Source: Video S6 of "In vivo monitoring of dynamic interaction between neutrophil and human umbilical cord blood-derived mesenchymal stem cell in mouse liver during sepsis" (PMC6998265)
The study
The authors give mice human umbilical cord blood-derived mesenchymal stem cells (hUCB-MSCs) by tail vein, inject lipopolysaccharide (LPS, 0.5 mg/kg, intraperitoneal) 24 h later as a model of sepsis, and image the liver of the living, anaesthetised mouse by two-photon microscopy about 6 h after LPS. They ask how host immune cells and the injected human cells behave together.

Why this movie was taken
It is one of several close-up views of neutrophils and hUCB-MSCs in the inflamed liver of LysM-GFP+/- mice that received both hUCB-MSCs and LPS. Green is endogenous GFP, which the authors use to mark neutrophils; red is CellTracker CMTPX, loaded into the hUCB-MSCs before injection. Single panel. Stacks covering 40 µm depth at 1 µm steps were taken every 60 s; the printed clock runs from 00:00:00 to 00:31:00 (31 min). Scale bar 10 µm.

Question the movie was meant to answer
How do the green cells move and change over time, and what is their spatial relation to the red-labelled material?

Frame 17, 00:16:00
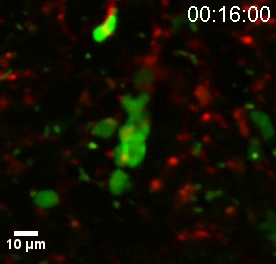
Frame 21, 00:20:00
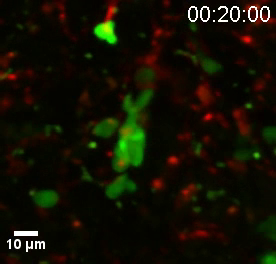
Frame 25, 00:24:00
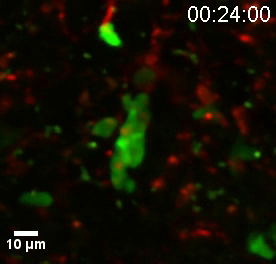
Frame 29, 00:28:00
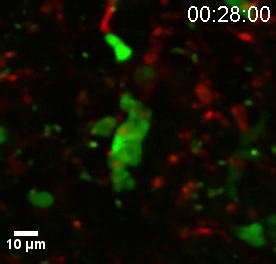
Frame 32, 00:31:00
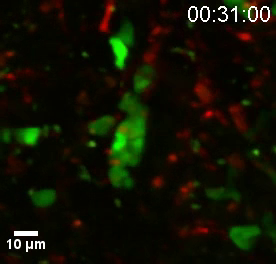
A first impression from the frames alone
A new GFP lobe reaches the dim body and by the last frame is almost or fully separated from the cluster. Frames: the top cell has one blunt lobe at 29 min. At 30 min a brighter, narrow lobe rises beside it toward the dim body. At 31 min a bright GFP patch overlaps the body's lower side, with a dark or very dim gap behind it. Inference: a whole cell may have squeezed out of the cluster, a front may have pinched off, or GFP material may have passed to a phagocyte. The patch is smaller than a typical single GFP cell here, which keeps pinching or partial hiding open. One-minute sampling and projection prevent a choice, and the movie ends at the event.

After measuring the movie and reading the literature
A green cell slips away from the cluster
Once, in the last two minutes, a green patch no bigger than a small white blood cell pushes out of a cluster, reaches a faint round body and looks detached, which may be one neutrophil crawling away.

What cannot be tested comes first: the movie gives no z-planes, nuclear label or later frame, so whether the patch is a whole cell stays open. The event was seen once, and its detached state in one frame.

What is seen. Neutrophils on a target extend, retract and leave. In frame 30 the cluster ends in one blunt lobe. In frame 31 a narrow, bright lobe rises about 4 µm towards the dim body. In frame 32 a bright patch overlaps the body's lower side, and the signal behind it falls. Green at that site never passed 35 in thirty frames, then reached 66 and 86. Drift was below 0.3 µm and no frame repeats. A companion cell beside the cluster keeps a saddle of 24-58; a lower cell goes from mostly 10-47 apart to 84-101 merged. The patch saddle is 86 in frame 31 (joined) and 36 in frame 32 (in the separate range, not at background).

Two parts of the first reading need correcting. The lobe is not new in kind: a finger from the same region almost reached the dim body at frame 22 and withdrew by frame 28, so 1 of 2 extensions looked detached. And size does not decide: 36 against 41-42 µm² for the smallest nearby cells at a fixed threshold, 20 against 41 µm² at half maximum.

Interpretation (inferred). A neutrophil, or its front half, leaving the cluster is most likely, about 60%. The sequence completes once in Video S9, where the saddle between two parting cells falls from 100 to 23 in three minutes, and once by eye in S10. Against it, the cluster's net loss (1186 units) is smaller than the patch (1834-2342), and the region's total green rises by about 2300. Emergence from overlap would explain that, but so would a cell arriving from another depth. A hidden neck is also possible. Pinching-off stays open, because S10 contains one tethered bead that becomes free, of only 8-10 µm². Uptake by the dim body has no positive evidence: its brightening began before the patch arrived.

Print. The paper uses this movie for attempted phagocytosis and, in the passages read, does not describe the event, but reports neutrophils moving away with human cell material. Transient swarms and vesicle or balloon release are established. Nothing beyond one more instance is left as new.

A single event at the movie's end, explicable by ordinary migration, has low interest. Raw planes, a nuclear dye and a longer recording would settle it.

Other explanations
1) Still one cell, with a thin or out-of-focus neck (about 18%). For: saddle 36 against background 7; 1 of 2 extensions here withdrew. Against: equally high saddles occur between separate cells.
2) Pinched-off fragment or anuclear cytoplast (about 10%). For: half-max area 20 µm²; in S10, 1 bright bead on a tether of a dim cell (frames 24-29) later lies free, 8-10 µm². Against: the patch is two to four times that bead's area. No nuclear marker, so untested.
3) Unrelated cell at another depth coming into view there (about 8%). For: the region's total green rises by about the patch's own signal, 31,385 to 33,662; green at the dim body's far side was already rising. Against: the frame 31 ridge is continuous with the cluster in projection. Needs z-planes, untested.
4) Green material taken up by the dim body (about 4%). For: overlap in projection. Against: the body's brightening began before the patch arrived and had come and gone at frame 22; the patch keeps a sharp edge outside the body. No phagocyte marker or depth, so untested.
Drift and repeated frames are excluded. Bleaching cannot produce an appearing patch. The red channel shows block compression, so absent red is weak evidence.

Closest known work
Nearest: PMC6998265 (source, opened): neutrophils carrying red debris move away and contact others; same mice, organ and behaviour class. Left as new: only this one instance, at the end of S6.
PMC11493610 (review, opened): swarms are dynamic and may be transient, and neutrophils may leave injured liver; not an individual exit at one-minute steps.
PMC8298094 (opened): budding and catapult-like release of cytoplasmic balloons from zebrafish swarms; resembles rival 2, but those are larger than nearby cell bodies and carry DNA.
PMC10897202 (opened): neutrophils shed large vesicles in mouse liver sinusoids in endotoxaemia; same organ and stimulus, but large vesicles are given as 0.1-2 µm and migrasomes up to 3 µm, against about 7 µm here.
PMC13419584 (preprint, opened): motile anuclear cytoplasts in LPS-inflamed lung; relevant to rival 2, other organ, nuclear label.
PMC10777075 (opened): in vitro swarms; notes that single cells in dense in vivo clusters often cannot be resolved.
PMC7753044 (opened): keyword search found nothing on fragments.

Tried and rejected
Red transfer with the patch: no rise in red, but the channel is compressed. Size as proof of a fragment or of a whole cell: depends on threshold, 36 against 42 µm² fixed, 20 against 41 µm² half-max. Signal budget as proof of a whole cell leaving: fails, since the total rises at frame 31 and the cluster's net loss is smaller than the patch. Depth from S7: its time point is near frame 1. LPS-only S2 as control: too coarse. S8: no clear exit on sampled frames.

